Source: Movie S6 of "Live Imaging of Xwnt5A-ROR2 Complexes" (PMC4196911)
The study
The authors made an EGFP-tagged version of the Xenopus non-canonical Wnt ligand Wnt5A (Xwnt5A-EGFP) and use it, together with its co-receptor ROR2 tagged with mCherry, to study ligand and receptor in living tissue.

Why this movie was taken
Each protein was also filmed without the other tagged protein; here both are expressed together. Xwnt5A-EGFP mRNA (150 pg) and ROR2-mCherry (40 pg) were co-injected into the two dorsal blastomeres of eight-cell Xenopus embryos. Dorsal marginal zones were explanted at stage 10.25 and this one was filmed at stage 12 (end of gastrulation) by spinning disc microscopy. Green is Xwnt5A-EGFP, red is ROR2-mCherry; yellow is where the two overlap in the merged image. Single panel. Optical sections 0.5 µm apart were captured every 20 s for 2 min at room temperature (7 frames; clock printed top left). It is not stated whether the frames are projections or single sections. A scale bar is drawn, but its length is not given.

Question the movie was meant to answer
Where are the ligand and the co-receptor in these cells, how do their distributions compare, and what happens to them over two minutes?

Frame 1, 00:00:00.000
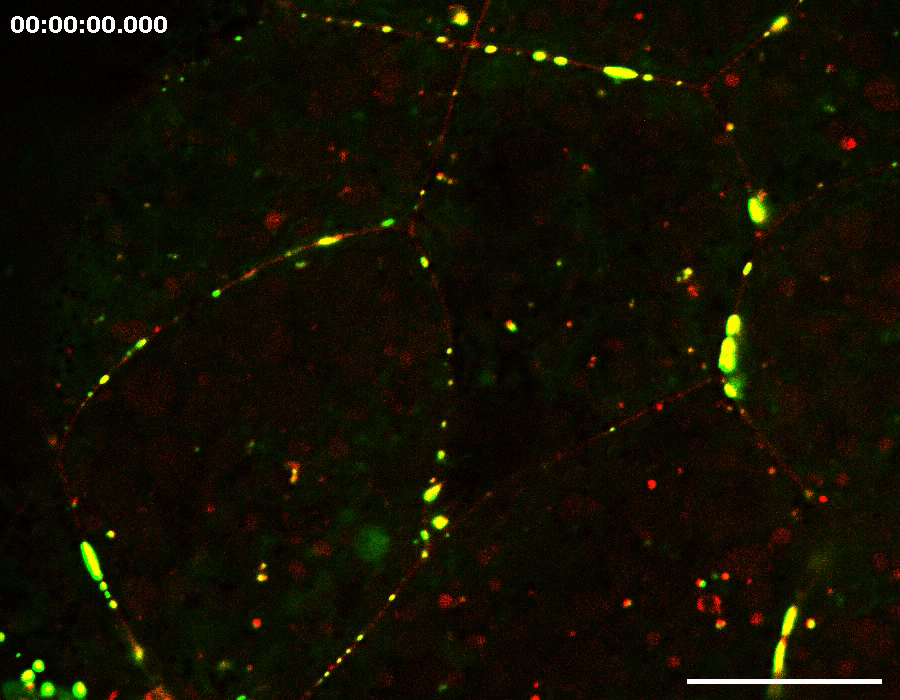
These are large dorsal marginal zone cells at the end of gastrulation, the tissue that narrows and lengthens by convergent extension. Wnt5A is a secreted, lipid-modified ligand that stays close to membranes. In other work, it engages Frizzled together with the single-pass receptor tyrosine kinase ROR2, driving non-canonical signalling to the cytoskeleton and cell polarity, and ligand-receptor complexes can cluster and be endocytosed. The movie asks whether ligand and co-receptor share sites when co-expressed, and whether those sites persist or move over two minutes.

At the start, ROR2-mCherry faintly traces most cell-cell contacts as a thin, nearly continuous line, so some receptor is spread along the membrane. Xwnt5A-EGFP instead sits in discrete spots and elongated patches along those contacts, and nearly all of them also concentrate ROR2. The largest patches lie along a few contacts and near some tricellular corners, while other borders carry only small beads; their brightness looks saturated, so relative amounts cannot be judged there. Inside the cells, some puncta contain both proteins, probably endosomes or secretory carriers, while others show mainly ROR2. The larger, dim discs may be autofluorescent yolk platelets. Because both mRNAs went into the same blastomeres, one frame cannot distinguish ligand captured from neighbours from ligand made by the same cell.

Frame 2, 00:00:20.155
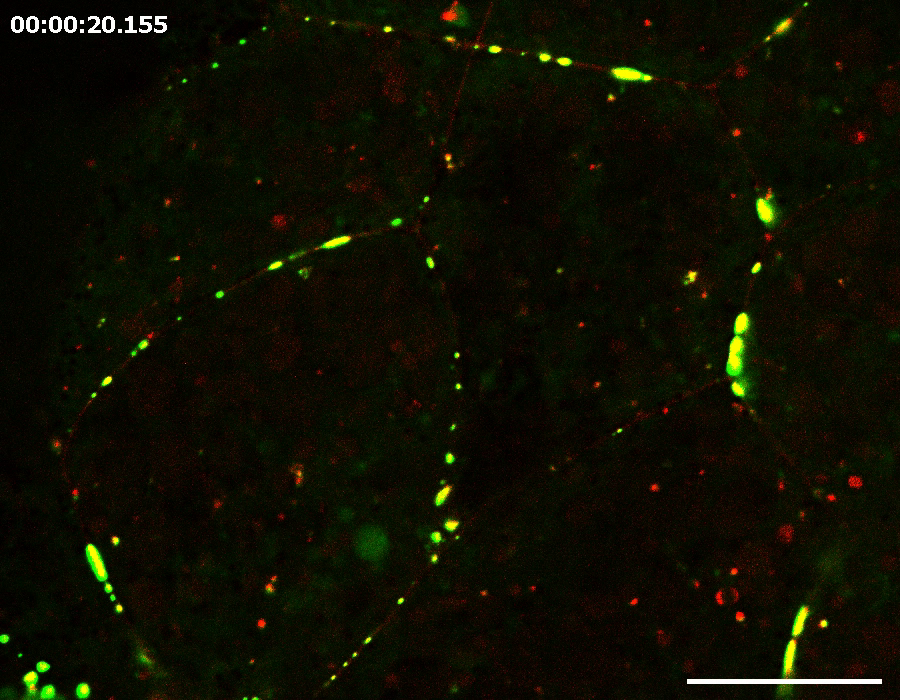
Over these 20 s the ligand-receptor assemblies at the cell contacts hold their places, while the vesicles inside the cells are more mobile. The cells have shifted slightly together. Allowing for that, the large Xwnt5A-EGFP/ROR2-mCherry patches and most of the smaller beads keep their order and nearly their spacing along each border. They neither spread along the membrane nor visibly enter the cytoplasm, so they are probably held by clustering, by binding to the extracellular matrix, or by engagement across the contact. Stable position does not exclude exchange of individual molecules, which this movie cannot show.

In the central cell, one bright double-labelled punctum is no longer visible, whereas another near the right border persists. Vesicle transport out of the optical plane would explain the loss better than degradation in 20 s. ROR2 has dimmed on the contacts, and its diffuse signal across the cells has dropped too, by about a fifth, while the diffuse Wnt5A signal is nearly unchanged. Such a tissue-wide, one-label loss points to mCherry bleaching, at least in part, more than to focus or local receptor removal. An extra patch at the upper left border lies close to earlier hazy signal, so it probably came into focus.

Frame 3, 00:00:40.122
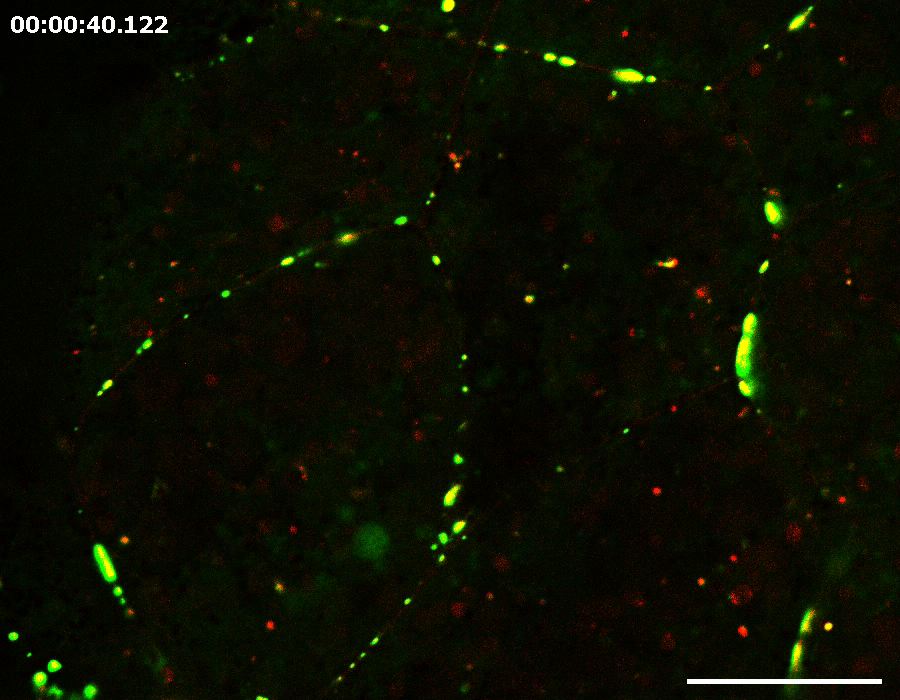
The contact-bound assemblies remain on their borders for another 20 s, but they are not rigidly fixed, while double-labelled carriers keep moving through the central cell. After allowing for the tissue's slight common drift, the beads and large patches keep their order, which supports local retention over free lateral spread. On the central cell's upper contact, however, two neighbouring beads have drawn closer, and the gap between their centres is now about a fifth smaller than at the start, so clusters can slide locally along the membrane. The upper lobes of the large patch on the right border now look joined. They have not closed up along the contact, so a change in focal plane explains this better than fusion of clusters.

Inside that cell, the double-labelled punctum near this border now probably lies farther into the cytoplasm and is drawn out, with Xwnt5A-EGFP and ROR2-mCherry only partly overlapping. Cytoskeletal transport of a tubulating endosome, or of two adjacent carriers, could produce this; movement between the two colour exposures could also separate the signals. A double-labelled punctum has appeared toward the left border, close to where one was lost, so it probably entered or re-entered the focal plane. Neither shows an uptake event.

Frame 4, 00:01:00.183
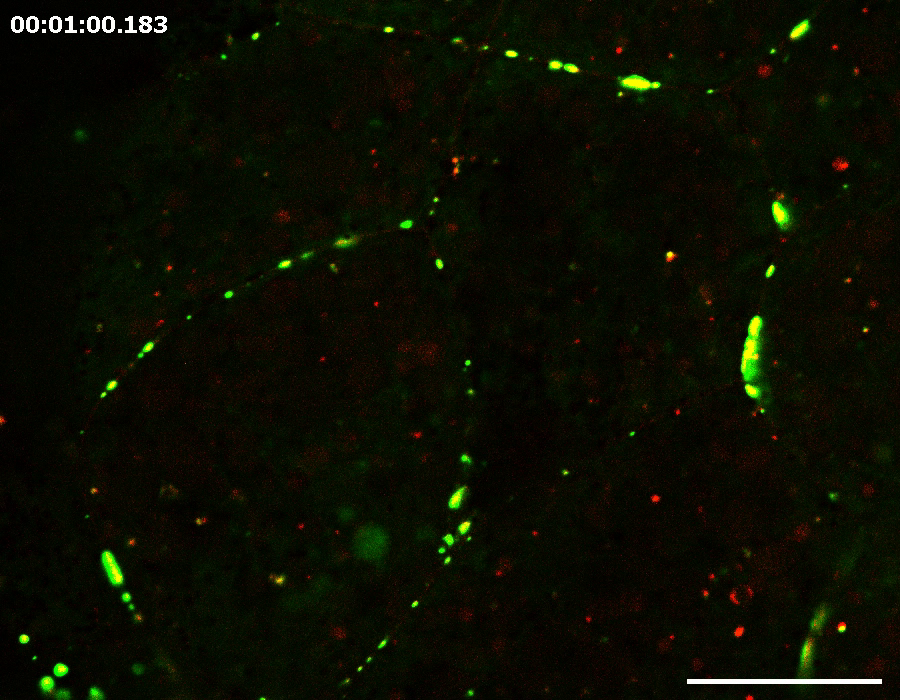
The contact-bound Wnt5A/ROR2 assemblies have now stayed on their borders in the same order for a full minute, apart from the tissue's common drift, although their spacing is not fixed. The two beads on the central cell's upper contact keep closing, with their centres now about 30% nearer than at the start, so clusters slide within the membrane while remaining on the contact. Residence at the contact still outlasts the visible residence of many cytoplasmic vesicles. The large patch on the central cell's right border still has its lobes, and no piece visibly buds inward. The patch on the lower right contact has blurred and dimmed, as expected if that border is leaving focus.

Inside the central cell, the drawn-out double-labelled carrier is now compact and only slightly displaced. Xwnt5A-EGFP overlaps one side while ROR2 extends beyond it, so retraction of a tubule, rotation, or two closely apposed vesicles are all possible. The double-labelled punctum toward the left border is gone, probably out of the focal plane. Near the lower right contact, a small ROR2-outlined ring, present since the start, still holds little detectable ligand. It is probably the limiting membrane of an enlarged endosome, suggesting that some internal receptor travels without much Wnt5A.

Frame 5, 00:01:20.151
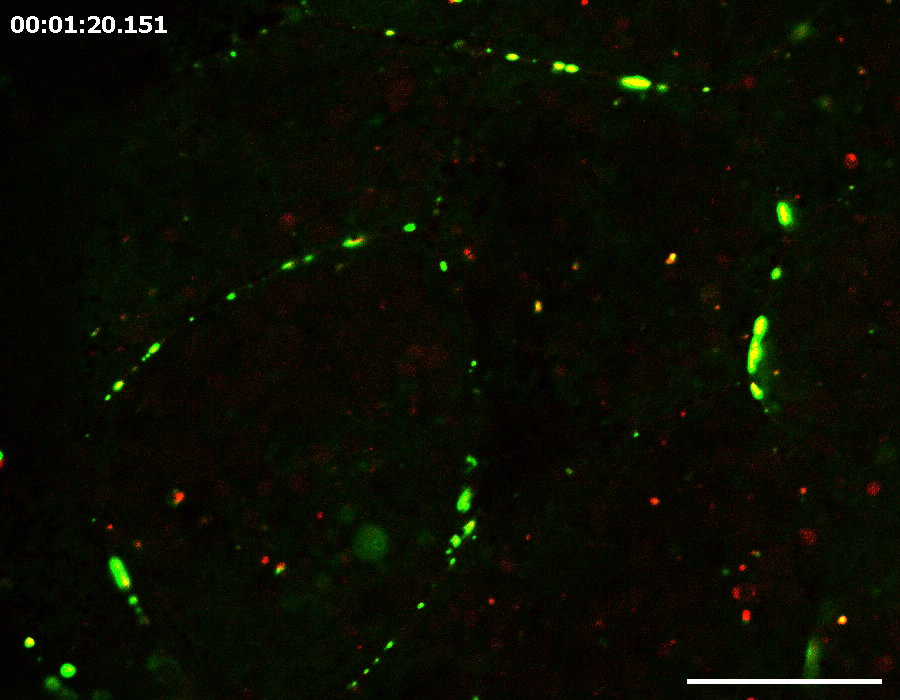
The Wnt5A/ROR2 assemblies remain on their contacts, now for 80 s, while some slide along them and the internal carriers keep passing through the visible plane. The two beads on the central cell's upper contact now touch, their centres about 40% closer than at the start, but their two ROR2 cores are still distinct. Steady approach over successive frames fits lateral movement of clusters in the membrane better than a focus change. In the large patch on the right border, the ligand-rich part between the main lobes and the lowest piece has faded. Nothing visible has left it for the cytoplasm, and patches on the upper and lower right contacts also blur, so focus loss is likelier than uptake.

Inside the central cell, the two-part carrier near that border has barely moved, but its Wnt5A-rich side now faces a different way. Its parts have stayed together, which favours a rotating endosome with separate domains or two tethered vesicles. A double-labelled punctum toward the left border is back at almost the same place as the one that vanished 20 s ago, so it is probably the same vesicle returning to the plane. Near the lower right contact, a ROR2-rich punctum probably moved toward the ring-shaped compartment, whose outline is now less complete; no fusion is visible.

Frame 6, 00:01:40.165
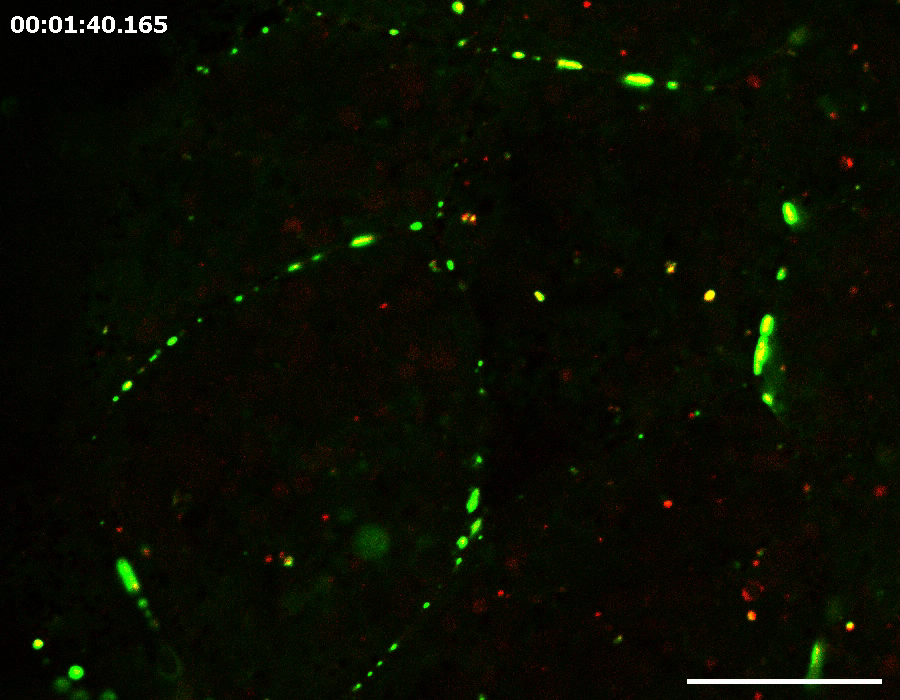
Wnt5A/ROR2 assemblies rearrange along the contacts without leaving them. On the central cell's upper contact, the two beads that had been closing and touching now form one elongated patch, probably by coalescence of clusters sliding in the membrane, although clusters merely packed together could look the same. Beyond the adjacent large patch, its small companion bead has moved farther off. On the outer border of the large cell beside the central cell, small beads that abutted a patch now lie apart from it, as if it had shed them or slid away along the membrane. Contacts thus retain clusters but do not freeze their positions.

The patch on the lower right contact has sharpened and brightened again, which supports focus change over uptake as the reason for its earlier fading. In the large patch on the central cell's right border, the lowest piece is smaller and slightly farther from the main lobes but remains on the contact.

Inside that cell, a bright, compact carrier containing both proteins now lies between this border and the two-part carrier, which looks dimmer and more fragmented. It could be a vesicle entering the plane, or the earlier carrier displaced while another took its place; 20 s sampling cannot decide. The double-labelled punctum nearer the left border persists, slightly displaced. Near the lower right contact, the ROR2 ring is visible again with the ROR2-rich punctum still separate.

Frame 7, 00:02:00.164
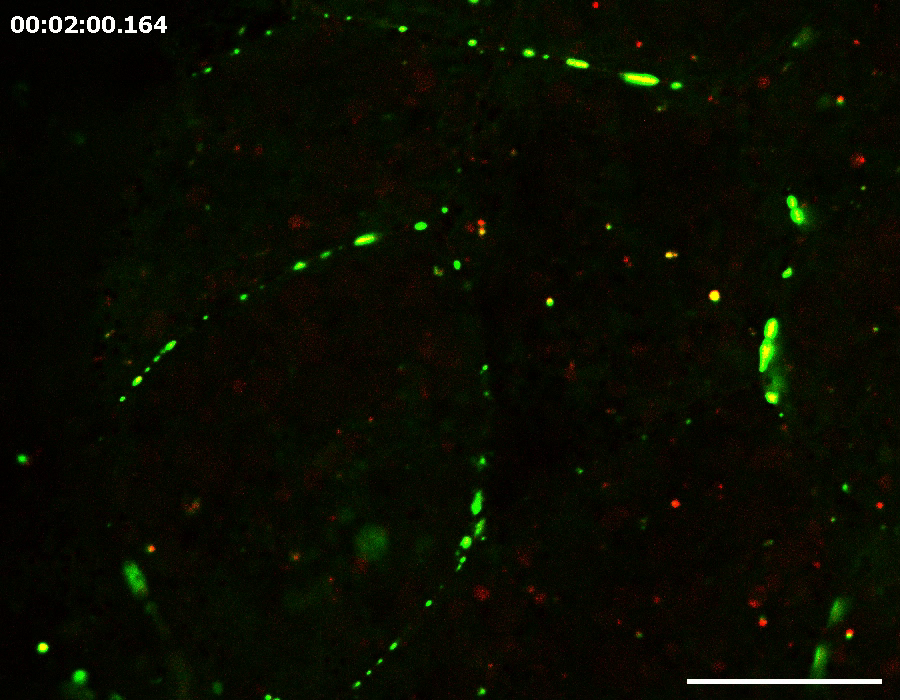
The Wnt5A/ROR2 assemblies have stayed on their contacts for the full two minutes while changing their grouping along them. The joined patch on the central cell's upper contact remains single, as expected if two clusters coalesced. On the outer border of the large neighbouring cell, the small beads now form a row between two patches. On the central cell's right border, the uppermost patch now resolves into two touching lobes, while the lower left patch blurs and a second hazy patch strengthens at the lower right contact. Opposite changes at different borders suggest tilt or focus in those cases.

ROR2 is now nearly undetectable along the thin membrane line, and only about half the ligand assemblies stand clearly above the local receptor background, against nearly all at the start. The diffuse receptor signal has also roughly halved, so bleaching probably contributes.

Inside the central cell, the compact double-labelled carrier stays in place, so it is distinct from the two-part carrier, which has moved slightly and tightened. The punctum nearer the left border now has Wnt5A extending beyond ROR2 on one side; separate endosomal domains, or movement between exposures, could explain this. Near the lower right contact, the ROR2 ring is reduced to a faint, incomplete outline, and the neighbouring punctum remains.

The movie thus shows shared assemblies that persist on contacts but slide and regroup there, alongside mobile carriers, with no traceable uptake linking them.

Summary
In other work, Wnt5A acts with Frizzled and ROR2 to drive non-canonical signalling in tissues that converge and extend. Here, dorsal marginal zone cells keep Xwnt5A-EGFP in discrete assemblies along their contacts, together with ROR2-mCherry. At 0:00 ROR2 also lines most contacts thinly and fills some cytoplasmic puncta without obvious ligand. Through 2:00 the assemblies stay on their contacts, but not at fixed spacing. On the central cell's upper contact two beads approach steadily, about 40% closer by 1:20, and form one elongated patch by 1:40; on a neighbouring border small beads separate from a patch and line up in a row. Other lobes and patches that fade or sharpen mostly fit focus or tilt.

Cytoplasmic carriers are more changeable. In the central cell, a two-part carrier is drawn out at 0:40, compact at 1:00 and probably still present at 2:00. A double-labelled punctum toward the left border, seen at 0:40, is missing at 1:00 and back in nearly the same place at 1:20, and a separate compact carrier appears by 1:40.

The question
The movie answers partly. Location is clear: at 0:00 nearly all contact assemblies contain both proteins, ROR2 extends farther along the membrane, and cytoplasmic puncta are double-labelled or mainly ROR2. In the companion stage 12 movie without tagged ligand, ROR2 lines the contacts far more smoothly, which fits recruitment of ROR2 into Wnt5A clusters, as the same ligand construct is reported to do (PMC6821757); expression and settings may differ, so this is not proof. Assemblies persist on contacts from 0:00 to 2:00 while sliding and regrouping; individual molecules could still exchange. Carrier movement is supported at 0:40, 1:00 and 1:40, but 20 s sampling breaks many tracks. No frame shows an assembly budding inward, so uptake is neither shown nor excluded; elsewhere Wnt5A/ROR2 complexes are internalised through clathrin and caveolin (PMC6821757). Whether ROR2 really declines at contacts is unresolved, and the movie alone cannot show binding or signalling.

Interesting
First, clusters appear to coalesce within the membrane: two beads close over successive frames and then stay joined at 1:40 and 2:00. I am confident of the approach, less of true fusion, since tightly packed clusters could look the same. Faster imaging of full stacks with super-resolution, and cytoskeletal inhibition, would test whether they merge and what moves them.

Second, ROR2 fades at contacts relative to Wnt5A between 0:00 and 2:00, while some cytoplasmic puncta stay bright. The diffuse receptor signal falls too, and in the companion ligand movie a different membrane label fades likewise while its bright puncta persist, so bleaching is likeliest. Yet ROR2-mCherry did not fade in the stage 12 movie without tagged ligand, so selective removal is not excluded. I am confident of the fading, not its cause. Matched illumination, full stacks and blocked endocytosis would test this.

Third, a ROR2-outlined ring with little detectable ligand, resolved from 0:00 to 1:40, suggests an enlarged endosome carrying receptor apart from most Wnt5A. Confidence is moderate; weak EGFP fluorescence in an acidic lumen could hide ligand. Rab5 and Rab7 markers, with an acid-tolerant ligand tag, would test it.

Fourth, neighbouring borders carry very different assemblies: some hold large lobed patches, others only small beads. Local receptor clustering, gaps between cells or matrix could trap ligand; another Xenopus Wnt, Wnt8, gathers at clusters of N-sulfo-rich heparan sulphate (PMC5719454). The cause here is uncertain. Volume imaging with a matrix marker, FRAP, and heparan sulphate digestion would help.

